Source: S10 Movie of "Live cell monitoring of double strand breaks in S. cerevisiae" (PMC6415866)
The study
The authors use fluorescently tagged repair and checkpoint proteins to follow site-specific DNA double-strand breaks in living budding yeast, and ask how several breaks in one nucleus are arranged and what controls this.

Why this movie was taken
It is one of a set of live recordings of strain VE290 (wild type for RAD52), in which galactose-induced HO endonuclease cuts three sites, each on a different chromosome. Filming began 3 h after HO induction. Green is Ddc2-GFP, a checkpoint protein that binds at or near broken DNA ends, so bright spots (foci) mark breaks; the caption does not say whether the GFP is the standard or the monomeric form. Single panel, spinning disk confocal; z-slices were 0.5 µm apart, and the methods say stacks were maximum-projected for presentation. The printed clock runs from 00:00 to 08:00, read as minutes:seconds, over 49 frames, so about 10 s per frame. Scale bar (green line) 5 µm.

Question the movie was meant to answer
How do the number and position of Ddc2-GFP foci in a cell behave over several minutes?

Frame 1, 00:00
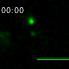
This budding yeast nucleus is holding chromosomes that HO endonuclease was induced to cut at three sites, each on a different chromosome. Known from other work, nucleases chew back the 5′ strands at an unrepaired break by about 4 kilobases per hour [PMC2869328], RPA coats the exposed single strands, and Ddc2 binds that RPA and brings in its partner kinase Mec1 (the yeast ATR) [PMC6692047]. Mec1 then signals through Rad53 to hold the cell before anaphase. A Ddc2-GFP focus therefore reports many Ddc2 molecules gathered on resected DNA, and does not count breaks directly. The movie asks whether damaged ends from separate chromosomes stay together, or part and rejoin, over minutes.

Three hours into induction, Ddc2 is already concentrated in one intense, slightly oval focus, with a much weaker one up to about 2 µm away, roughly the width of a haploid yeast nucleus (radius about 0.9 µm) [PMC7924958]. Distances here are upper estimates: the scale bar runs off the frame edge, and full bars in several sibling recordings suggest true values about 15% smaller. Both foci could lie in one nucleus, though no nuclear or cell outline confirms it. With three cuts expected and two foci seen, the bright one probably holds more than one break; more extensive resection at a single break, or incomplete cutting, could also explain it. Projection can also merge foci that are separated in depth. The diffuse signal at the field edge may be a neighbouring cell without a clear focus.

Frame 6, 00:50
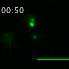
The bright Ddc2 focus comes apart into two: it stretches within 10 s, resolves into unequal foci by 30 s, reaches about 0.9 µm separation, then closes slightly to roughly 0.7 µm by 00:50. Resection at several kilobases per hour would expose only tens of nucleotides in this time, so the second focus is very unlikely to be a newly processed break. More likely, two existing Ddc2-coated sites were close together and chromatin motion separated them.

This supports the earlier suggestion that the bright focus held more than one damaged site. With the faint distant focus, still about 2 µm from the brightest one, there are now three foci, matching the three expected cuts. That match does not assign one break to each: the two ends of a single break could have parted, or foci stacked in depth could have shifted sideways without ever having been joined. The faint focus flickers in intensity, which does not show Ddc2 gain or loss.

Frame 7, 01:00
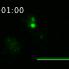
The two sites that came out of the bright Ddc2 focus stay apart and move slightly further from each other, from about 0.7 to 0.9 µm in 10 s. The brighter one remains compact and intense while its weaker partner looks slightly elongated. Small back-and-forth changes like this fit chromatin diffusing within a confined space, with no firm link between the two damaged sites. A flexible tether, such as two ends of one break still loosely held, would also allow it.

The faint distant focus dims further and reappears about 1 µm to the side, a large step for a yeast locus in 10 s. It now lies about 3 µm from the far member of the pair, more than a typical nucleus spans, so my earlier match of three foci to three cuts is weaker. It could sit in an enlarged or stretched arrested nucleus, or not belong to this nucleus at all. The neighbouring diffuse signal also shifts and is now about nucleus-sized, probably unfocused Ddc2 in another nucleus. Its shift of roughly a micrometre is not shared by the close pair, so the field as a whole did not drift.

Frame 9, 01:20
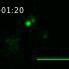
The two Ddc2-marked sites move independently without rejoining. The bright one shifts about 0.8 µm between 01:10 and 01:20, while its weaker partner barely moves, so drift of the whole cell cannot explain it. Their separation stays near 0.9-1.0 µm even as the line between them swings by roughly 60°. In other studies yeast chromatin near breaks becomes more mobile, but this is still a large step for 10 s; nuclear rotation may have added to it. A near-constant separation would also fit a loose tether, but three time points cannot show one.

The bright focus is elongated at 01:10 and round again by 01:20. It may hold two sites that briefly parted, or it may have moved during the z-stack, so I would not count another focus. The faint distant focus now lies over 3 µm from both members of the pair, further weakening the case that it shares their nucleus. The neighbouring cell's Ddc2 remains diffuse.

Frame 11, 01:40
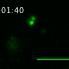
The two Ddc2-marked sites draw closer without merging, after parting slightly to about 1.1 µm at 01:30 and then closing to about 0.7 µm by 01:40. The brighter site again does most of the moving, about 0.5 µm in the last 10 s, while its partner shifts little. The changing gap argues against the near-constant spacing suggested earlier; confined chromatin motion explains it, and a flexible tether remains possible.

The weaker site becomes clearly brighter, by roughly a quarter to a half since 01:20, while the stronger one gains a faint halo. The stronger focus sits near the same displayed maximum throughout, so its peak cannot show whether it gave up any Ddc2. Motion or a depth change during the z-stack is a simpler explanation for the weaker site's gain than net recruitment.

The faint signal is now diffuse and about 2.2-2.5 µm from the pair, so I previously leaned too heavily on distance to exclude it from their nucleus. The neighbouring cell's Ddc2 stays diffuse.

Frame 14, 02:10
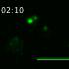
The two Ddc2-marked sites part again without either dispersing or fusing: their gap opens from about 0.7 µm to 1.1 µm by 02:00, then eases to about 0.9 µm. This time the weaker site makes the first move, about 0.4 µm in 10 s, and then stays nearly still while the brighter one takes steps of about 0.3-0.4 µm. Both sites are therefore mobile, and the brighter one is not always the mover. Repeated approach and retreat within about a micrometre fits confined chromatin motion, though a loose tether is still not excluded.

The weaker site's brightness goes down, up and down again, dimming at 01:50, matching its 01:40 level at 02:00 when the sites are furthest apart, and fading by 02:10. Since it brightens both near to and far from its partner, its intensity does not track contact, and motion or depth is likelier than Ddc2 passing between the sites.

The faint distant signal gathers back into a compact focus about 2.2 µm from the weaker site. It is probably a persistent Ddc2-bound site passing in and out of good focus, rather than one losing and regaining Ddc2. Three foci are distinct again, but their shared nucleus remains unproven. The neighbouring cell's Ddc2 stays diffuse.

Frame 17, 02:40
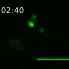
All three Ddc2-marked sites stay separate and compact, and the distant one is now close enough to fit comfortably in the same nucleus. That site steps about 0.6 µm toward the brightest focus by 02:20, then stays about 1.9-2.0 µm from it. All three now lie within roughly 2.4 µm of one another, which strengthens the shared-nucleus reading I had weakened, though no envelope is marked.

The close pair opens to about 1.3 µm by 02:20 and holds that gap to 02:40, exceeding the one-micrometre range I gave earlier. Any tether must therefore be longer than I implied; confined chromatin motion remains the simpler explanation. In the last 10 s the brightest and distant sites shift about 0.3 µm in the same direction while the weaker site moves differently, so the nucleus is not simply translating as a whole. One shared step could be chance.

The brightest focus elongates again by 02:40, so it may hold two sites or have moved during the z-stack. The neighbouring cell's Ddc2 stays diffuse.

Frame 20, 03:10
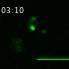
The damaged sites keep moving independently, and the close pair reaches its widest gap yet without any Ddc2 focus dissolving or fusing. The pair closes from about 1.3 to 1.05 µm by 02:50, then opens to about 1.5 µm by 03:10, mostly because the bright site takes two steps of roughly 0.4 µm away from its partner. Any tether must therefore stretch further than the 1.3 µm seen before, making a tight link between these sites still less likely.

The distant site follows its own path: it drifts away until 03:00, then steps about 0.5 µm in a different direction from the bright site. It comes to lie about 2.9 µm from the weaker site before closing to about 2.6 µm, so "comfortably" in the same nucleus was too strong; a large arrested nucleus could still hold all three.

The bright focus rounds up and elongates again, which may mean two unresolved sites, or motion during the z-stack. The neighbouring cell's Ddc2 stays diffuse.

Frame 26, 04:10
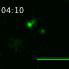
The widely parted Ddc2-marked sites come back together but do not merge, so their widest gap was an excursion and not a lasting separation. The pair closes from about 1.5 to 1.1 µm by 03:30, reopens slightly, then shrinks to about 0.8 µm by 04:00-04:10. The weaker site drifts roughly 0.5 µm toward its partner over the minute. In the last 10 s the bright site steps about 0.6 µm sideways while the other two barely move, so it can turn around its partner without whole-nucleus rotation. Repeated return fits confined chromatin motion; a long, flexible tether also remains possible.

The distant site comes within about 1.5 µm of the bright one at 03:30, then moves back to about 2.3 µm. All three end within that distance, modestly strengthening the shared-nucleus reading.

The neighbouring cell shows a compact Ddc2 spot only at 03:50; noise or a dim focus briefly in good focus is likelier than assembly and loss within 20 s.

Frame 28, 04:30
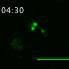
The three Ddc2-marked sites gather into their tightest arrangement yet, all within about 1.6 µm, again without merging into one focus. A single yeast nucleus could easily hold them, which strengthens the shared-nucleus reading, though proximity in projection is not proof. The distant site approaches the brightest by about 0.2 µm by 04:20; most of the tightening comes in the next 10 s, as the close pair shifts toward it.

The close pair stays about 0.75-0.8 µm apart, but by 04:30 its members are nearly equal in brightness and joined by signal along one side. Matching nearest positions, the bright site moved about 0.65 µm and dimmed while its partner brightened almost in place. The sites could instead have swapped places, or the bright focus could have split with one part joining the weak site, so I can no longer follow their identities securely. Regrouping or depth changes would explain this more simply than net Ddc2 transfer within 10 s.

The neighbouring cell's Ddc2 stays diffuse.

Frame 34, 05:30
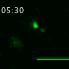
The close pair of Ddc2-marked sites now coalesces, so three foci become two without any sign that a break has been repaired. The sites stay about 0.75 µm apart until 04:50, while the stronger signal switches position from frame to frame. They close to about 0.5 µm by 05:00, and by 05:20-05:30 only one bright, elongated focus can be resolved. Chance encounter of mobile damaged chromatin could bring them together. The elongation suggests two sites lying side by side below the resolution limit, perhaps still separated in depth. Attraction between Ddc2 or repair proteins, or weak GFP dimerisation if the standard form was used, could prolong contact, but 10-20 s of overlap cannot show this.

The distant site almost vanishes at 05:10 and returns, probably through focus changes, then comes within about 1.2 µm of the merged focus. This further favours one shared nucleus. The neighbouring cell's Ddc2 remains mostly diffuse.

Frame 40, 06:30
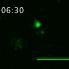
The two coalesced Ddc2-marked sites stay unresolved for the whole minute, so their apparent contact has lasted about 70 s and looks more than a passing overlap. The same sites had often changed their gap by 0.2-0.5 µm in 10-20 s, so seven consecutive frames without resolvable separation modestly favour something holding them. The joined focus also keeps most of the light the two sites gave just before they met, which argues that neither site simply faded away. Cohesion between Ddc2 or repair proteins, or GFP dimerisation, could do this; slow confined diffusion or stacking in depth remains possible.

The merged focus drifts only about 0.4 µm overall, without the 0.4-0.8 µm jumps seen earlier. Two joined chromatin regions might move less, although averaging two unresolved sites would also damp motion. Its shape is not settled: it rounds up by 05:50, stretches again at 06:10, then becomes a bright core with a shoulder by 06:30, so the sites are probably shifting around each other within less than about 0.5 µm.

The distant site comes within about 1.1 µm of the merged focus at 05:40, close enough for their signals nearly to touch, but does not join. It fades at 05:50, nearly vanishes at 06:00, returns at 06:10 about 1.7 µm away, then closes to about 1.4 µm. The neighbouring cell's Ddc2 stays diffuse.

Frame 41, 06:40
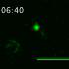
The two coalesced Ddc2-marked sites stay together and now move as one. The focus shifts about 0.45 µm in 10 s, and its shoulder draws in to leave a compact spot with only a slight taper. Contact has lasted about 80 s, and staying unresolved through a step this large modestly supports physical cohesion. Stacking in depth, or motion of the whole nucleus carrying both sites, could look the same.

The step also weakens my suggestion that joining had damped their motion: it falls within the 0.4-0.8 µm range seen before they met. Rounding up probably means the sites lie closer or are lined up in depth, not that a break was repaired.

The distant site stays faint and separate, about 1.4 µm away. It shifts only about 0.2 µm, on a course some 60° off that of the joined focus, so a shared shift of the whole nucleus can explain only part of the step; its signal is too dim and streaky to say more. The neighbouring cell's Ddc2 remains diffuse; its arc-like pattern is too weak to indicate a nuclear rim.

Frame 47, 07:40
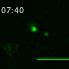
The coalesced Ddc2-marked sites remain unresolved from each other for another minute, extending their apparent contact to about 140 s, while the distant site comes close and leaves without joining. Contact this long favours cohesion over chance overlap, although two sites confined to neighbouring regions or stacked in depth could still look like this. The joined focus stretches again at 07:10, which suggests two sites side by side, but from 07:20 it is rounder and its total light is about 10% lower. By 07:40 it is as small as the bright site was alone, with faint haze on one side. The weaker site may therefore have turned behind its partner or slipped out of focus, so these last frames support continued contact less firmly.

The distant site comes within about 1.0 µm of the joined focus at 06:50, then retreats to about 2.1 µm by 07:40. The joined focus barely moves from 07:00 to 07:30 while the gap widens, so the distant site moves independently. Coming near therefore does not ensure joining, though the two may have been apart in depth. Its brightening by 07:40 probably reflects better focus.

The neighbouring cell shows a clear compact Ddc2 spot again in just one frame, 07:20. A second appearance makes a dim focus, usually out of focus or below detection, more plausible than noise alone.

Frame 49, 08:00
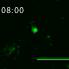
The joined Ddc2 focus ends the recording still single, about 160 s after its two sites first became unresolvable. It shifts only about 0.2 µm, but the faint haze beside it at 07:40 becomes a short tapering extension by 08:00. The two sites may be sliding apart within it, though motion during the z-stack could produce the same shape, and one site could instead have gone dim or out of focus.

The distant site spreads and dims at 07:50 as it shifts about 0.5 µm, then is barely detectable about 2.3 µm from the joined focus. It has faded and returned before, so loss of focus is likelier than Ddc2 release or repair. Bleaching may contribute: the displayed light of the close sites together has fallen by roughly 30% since the first minutes, and has done so gradually. The neighbouring cell's Ddc2 remains diffuse and patchy.

Over eight minutes, then, one bright focus opened into two mobile sites that later came back together, while the third never visibly joined. Focus number therefore reports the momentary arrangement of damaged sites more than the number of breaks. Reversible cohesion could help, but this one cell cannot separate it from confined motion or overlap in depth.

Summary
Known from other work: nucleases resect broken DNA at about 4 kb per hour [PMC2869328], RPA coats the single strands, and Ddc2 gathers there with Mec1 to signal arrest [PMC6692047]. Each Ddc2-GFP focus therefore marks processed damage, not necessarily one break.

At 00:00 this cell had one intense focus and one faint, distant focus. By 00:30 the intense focus had resolved into two, too fast for new resection to explain. For over four minutes these two sites approached and parted repeatedly, with gaps of about 0.7 to 1.4-1.5 µm (widest at 03:10), often in steps of 0.3-0.8 µm per frame. Confined chromatin motion is the simplest explanation; elsewhere a single HO break tracked with Ddc2-GFP explored a radius of about 1 µm [PMC12325611]. The close pair and the distant site gathered within about 1.6 µm at 04:30, when individual identities became uncertain. The pair merged between 05:00 and 05:20 and stayed unresolved until 08:00, when a tapering extension remained. The distant site came within about 1.1 µm at 05:40 and 1.0 µm at 06:50 but never visibly joined, and was barely detectable at the end. Distances are upper estimates: the scale bar is cut off by the frame edge, and full bars in several sibling recordings suggest true values about 15% smaller. The brightest focus stays near the same displayed maximum, so small intensity changes say little about Ddc2 gain or loss.

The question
Partly answered. Ddc2 foci change in number and position within tens of seconds: two at 00:00, three through most of 00:30-04:50, then two from 05:20, with the faint one sometimes nearly lost. The sites move independently (01:10-01:20, 07:00-07:30), and separation is reversible (00:00, 03:10, 06:30). So focus number reports the current arrangement of damaged sites more than the number of breaks.

Sibling recordings of the same strain show both outcomes. In S12 two foci merge, reopen briefly until about 03:10, then stay unresolved to the end at 09:50; in S4 and S9 two main foci stay separate, mostly about 1.0-1.5 µm apart, for 5-6 minutes.

One cell, projected in depth and without a nuclear marker, cannot show that all foci share a nucleus, which break each contains, or whether the merged sites truly touch. It also cannot show what controls clustering.

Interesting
1. Two sites stayed unresolved for about 160 s after minutes of frequent gap changes, even through a 0.45 µm step (06:40). The merged focus kept most of the pair's light until about 07:10, so both sites were probably still in it; after 07:20 it was dimmer and no wider than one site alone, so the last 40 s are less secure. This could mean reversible cohesion between repair or checkpoint assemblies; in other work on yeast, Rad52 assemblies fuse like droplets [PMC7000754], but nothing here reports Rad52. Confidence is low to moderate. Test: track contact lifetimes in 3D in many cells, with differently tagged cut loci, monomeric GFP and repair mutants, against simulated confined diffusion.

2. The distant site stayed faint and apart despite two close approaches. It may carry less resected DNA or be anchored, for example at the nuclear envelope; it may also just lie out of focus, or in another nucleus. Confidence is low. Test: mark that locus, the envelope and RPA, and measure Ddc2 intensity in 3D.

3. The neighbouring cell's Ddc2 stayed mostly diffuse, with brief compact spots, clearest at 03:50 and 07:20. It may be uncut, little resected or already repaired. Confidence is moderate for the difference between cells, low for its cause. Test: follow single cells from induction with marked HO sites and an RPA reporter.

